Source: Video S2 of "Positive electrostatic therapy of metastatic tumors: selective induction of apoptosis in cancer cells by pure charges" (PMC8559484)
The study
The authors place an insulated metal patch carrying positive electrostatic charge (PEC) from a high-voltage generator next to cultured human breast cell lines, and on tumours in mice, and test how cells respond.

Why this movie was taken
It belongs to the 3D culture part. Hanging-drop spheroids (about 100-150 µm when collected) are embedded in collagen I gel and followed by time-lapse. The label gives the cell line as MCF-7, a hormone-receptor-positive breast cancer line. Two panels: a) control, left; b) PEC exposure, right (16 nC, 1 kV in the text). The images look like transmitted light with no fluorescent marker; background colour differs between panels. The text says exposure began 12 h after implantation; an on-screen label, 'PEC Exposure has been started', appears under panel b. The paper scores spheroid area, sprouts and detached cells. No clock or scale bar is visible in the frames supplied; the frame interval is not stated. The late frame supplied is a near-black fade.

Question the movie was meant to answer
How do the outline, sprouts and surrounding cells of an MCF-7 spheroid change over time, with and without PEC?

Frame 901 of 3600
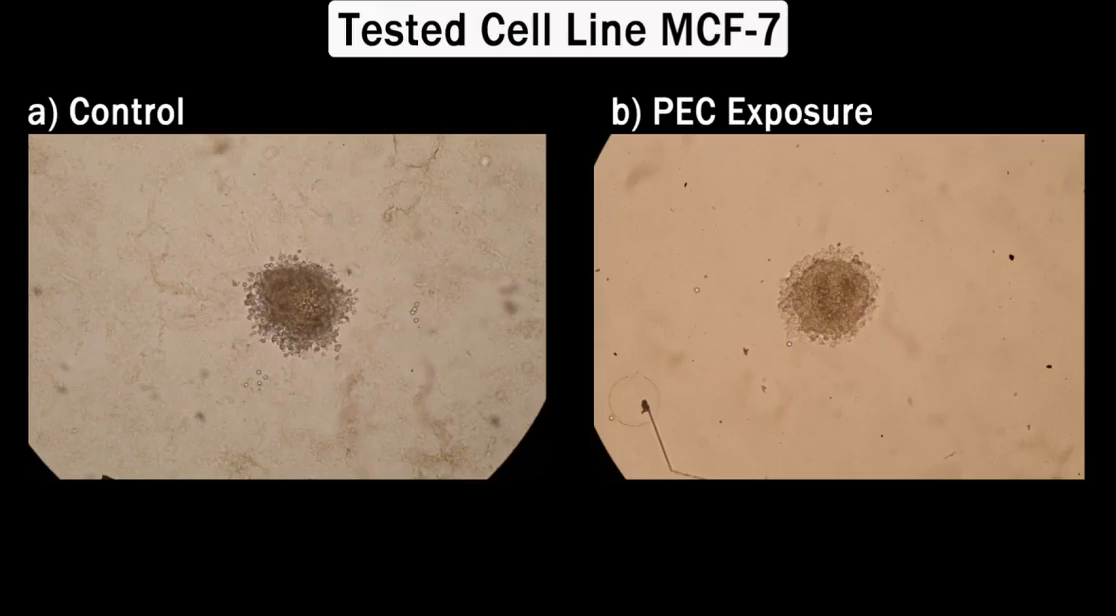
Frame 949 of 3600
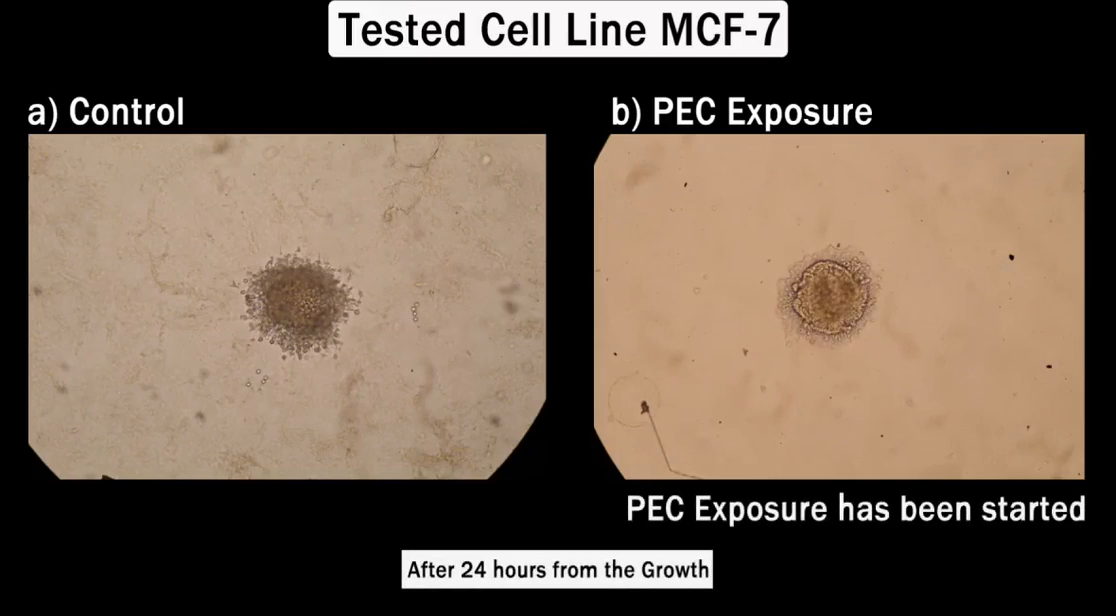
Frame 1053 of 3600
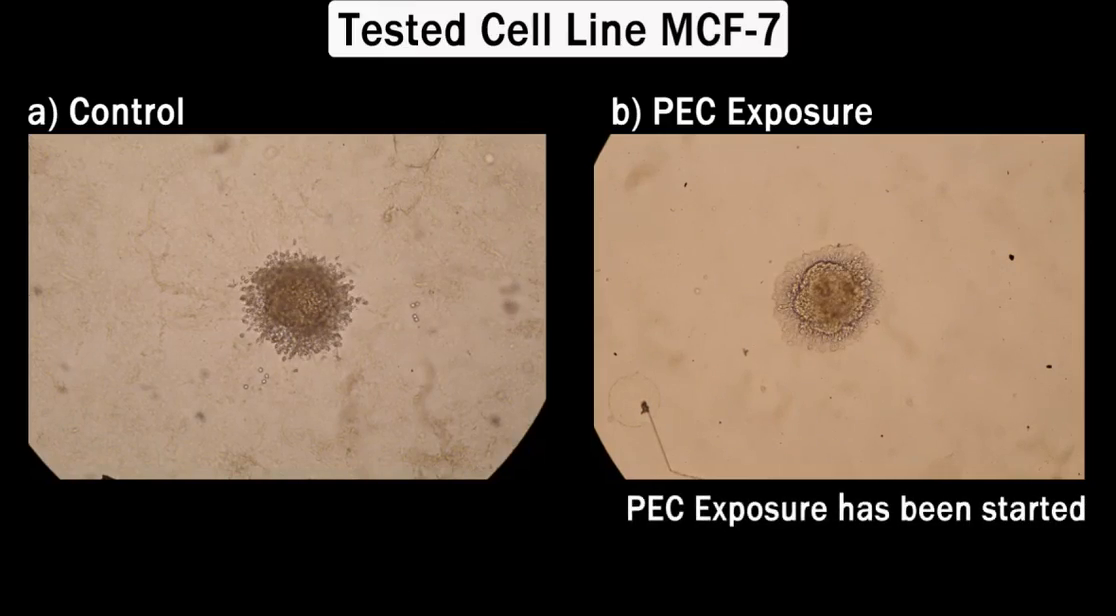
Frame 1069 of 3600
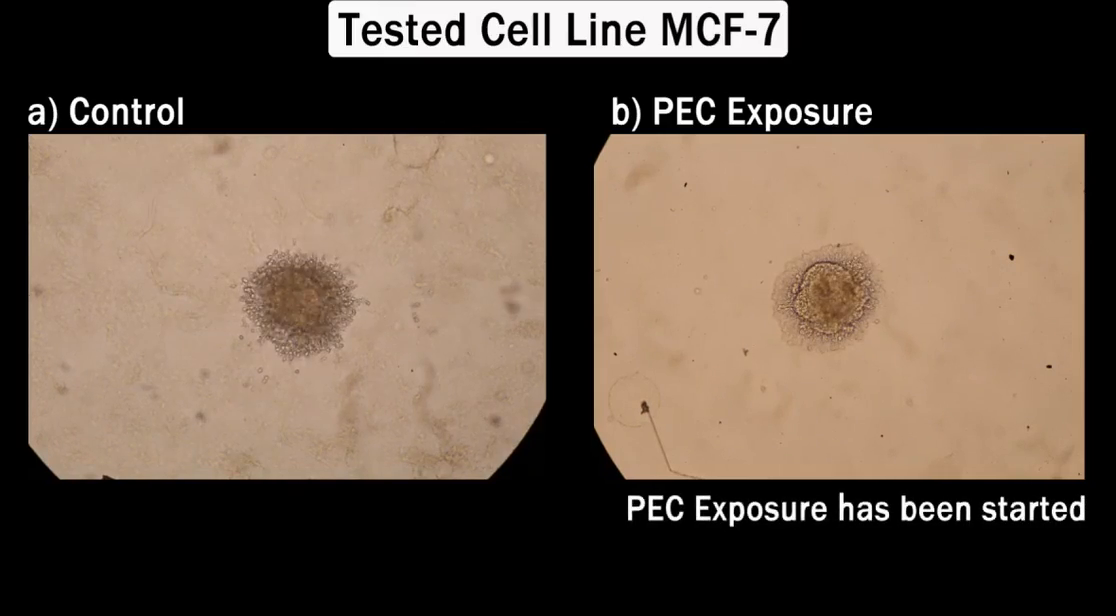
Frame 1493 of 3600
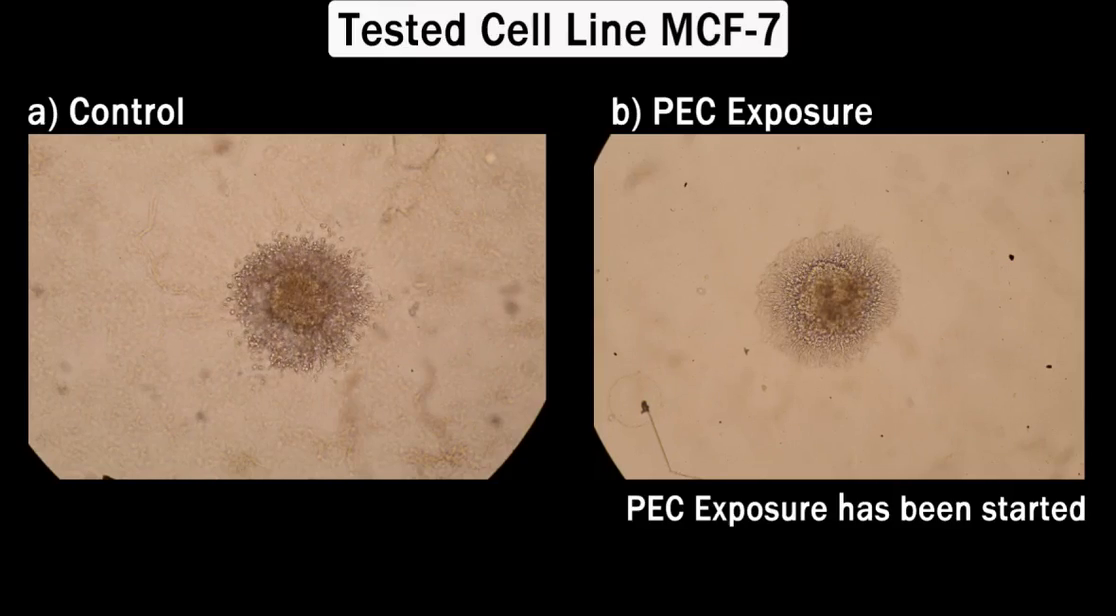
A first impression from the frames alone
Round bodies in the gel move toward the exposed spheroid before its edge reaches them, while nearby specks stay put. Seen by eye: the lower body is stationary until about frame 566, then shifts up and right as the rim loosens (frames 667-901). The left body creeps to the right over frames 901-2549, by roughly one fifth of the starting spheroid width, until the sheet meets it. The two lie in different directions, yet each moves roughly toward the spheroid centre. Dark specks in the same field hardly move, which argues against stage drift. Inference: the bodies may be carried by collagen that rim cells reel in, which would be direct evidence for the traction the notes only assumed. The onset, close to rim loosening and before the exposure label, fits that. Alternatives are isolated cells crawling toward the spheroid, or specks on the dish in a plane that cannot report gel motion.

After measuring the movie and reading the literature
Debris around tumour spheroids is drawn inward
Around a ball of breast cancer cells in a collagen gel, most of the nearby bodies and specks that could be followed slide toward the ball, as if the gel were being pulled in; the same happens beside an untreated ball, and such inward pulling is already known from other cancer cells.

Cause first: nothing here tests what pulls. There are no beads, collagen signal, depth stack or inhibitor. What can be seen is motion.

Both bodies named by the first reader move toward the exposed MCF-7 spheroid: the lower one 3.8 px by frame 880, the left one 1.4 px by then and 9.6 px more by 2071, beside a spheroid that starts about 75 px wide. They are not alone. Of ten sample-borne objects followed within 140 px, six moved clearly inward by frame 880, one was borderline and three did not. Two of the strongest movers are dark specks. The stationary ones may lie at another depth, but one focal plane cannot show that. An automatic analysis of all specks in this panel found no significant trend with distance, so the exposed panel alone would be a thin case.

The reader's drift control does not work. Several of the darkest fixed specks ignore the common shifts of the sample and stay sharp through the refocus near frame 913, so they are probably dirt in the optics. Far specks that do belong to the sample give a valid reference, and the inward motion survives it.

The unexposed MCF-7 panel carries the argument, because its background texture can be tracked widely. In frames 500-900, 196 of 202 patches within 150 px moved inward, in all four sectors; interleaved frames as a null gave 102 of 216 and zero median. Displacement falls with distance. A converging field fits better than magnification or uniform shift, and a synthetic pull is recovered. Against this, the fitted centre misses the spheroid's by about 15 px, and the advantage is modest in the last window. The unexposed MDA-MB-231 panel agrees in its first window (87 of 99) but is weaker later and hardly separates the models. The exposed MDA-MB-231 panel cannot be tested.

So the gel is drawn inward around the unexposed MCF-7 spheroid and probably around the exposed one. It is not a charge effect: it begins before the label and occurs without charge. Rim loosening is not shown to trigger it, since the control shows it from frames 100-500. The left body moves three to four times as far as a speck beside it and later enlarges, so it is probably a living cell adding its own movement.

The source text and figures viewed do not mention gel motion; supplementary images could not be opened. The phenomenon is established: PMC4896628 maps it in bright field, and PMC4791242 shows it needs contractility. What remains is another cell line, one spheroid per condition.

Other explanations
1. Round bodies are isolated cells moving on their own: about 40% that this adds to the left body's path, about 10% as sole cause of the pattern. For: similar bodies in the control increase in number and wander; the left body enlarges and elongates after ~1500 and outruns its neighbour. Against: dark debris and control background also move inward.
2. Stage drift: below 3%; far sample specks are the reference, and opposite sectors move in opposite directions.
3. Refocus or magnification: about 5% for MCF-7; about 20% for the weaker MDA control, where the models are hardly separated. The refocus at ~913 breaks the tracks.
4. Depth differences (some specks on the dish): about 60% as the reason for the non-movers; not testable in one plane.
5. Passive surface-tension or poroelastic pull instead of traction: about 20%; published (PMC11069407), not separable here.

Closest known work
Nearest: PMC4896628 (opened). CT26 spheroids in collagen I; bright-field correlation, checked with beads, shows collagen flowing toward the spheroid from 3 h after seeding, decreasing radially, before invasion at about 9-12 h; a dark particle is shown moving toward the spheroid. Same phenomenon and almost the same measurement. What is left as new is only the cell line (MCF-7) and the observation that a bystander body outruns nearby debris (one body).
PMC4791242 (opened): HT1080 spheroids; beads move toward the spheroid, about 68 um in 7 h, cut to about 6 um by Y-27632 or blebbistatin. Supplies the mechanism missing here.
PMC7192581 (opened): method for spheroid contractility from inward deformation.
PMC11069407 (opened): glioblastoma spheroids; gel contracted before migration, through surface tension and poroelasticity.
No MCF-7-specific report appeared in searches 23, 28, 30, which cover titles and abstracts only, so its absence is weak evidence.

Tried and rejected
Rolling-template tracking lost bodies after the refocus, so two-epoch centroid tracking replaced it (a check stopped on an array-length error). Automatic speck-wide trend in the exposed panel: null, counted against. Bottom-left round body as far control: rejected in the first epoch because an air bubble beside it gave a baseline SD of 1.9 px; in the second epoch it moved +2.0 px inward at 250 px from the centre, which gel pull does not readily explain. Exposed MDA-MB-231 panel: only 70-85 patches, mostly edges and bubbles, no consistent sign. Adjacent averages as a null in a check are 42 frames apart and contain real motion (0.11 px, near the expected share), so an interleaved odd/even null replaced them.

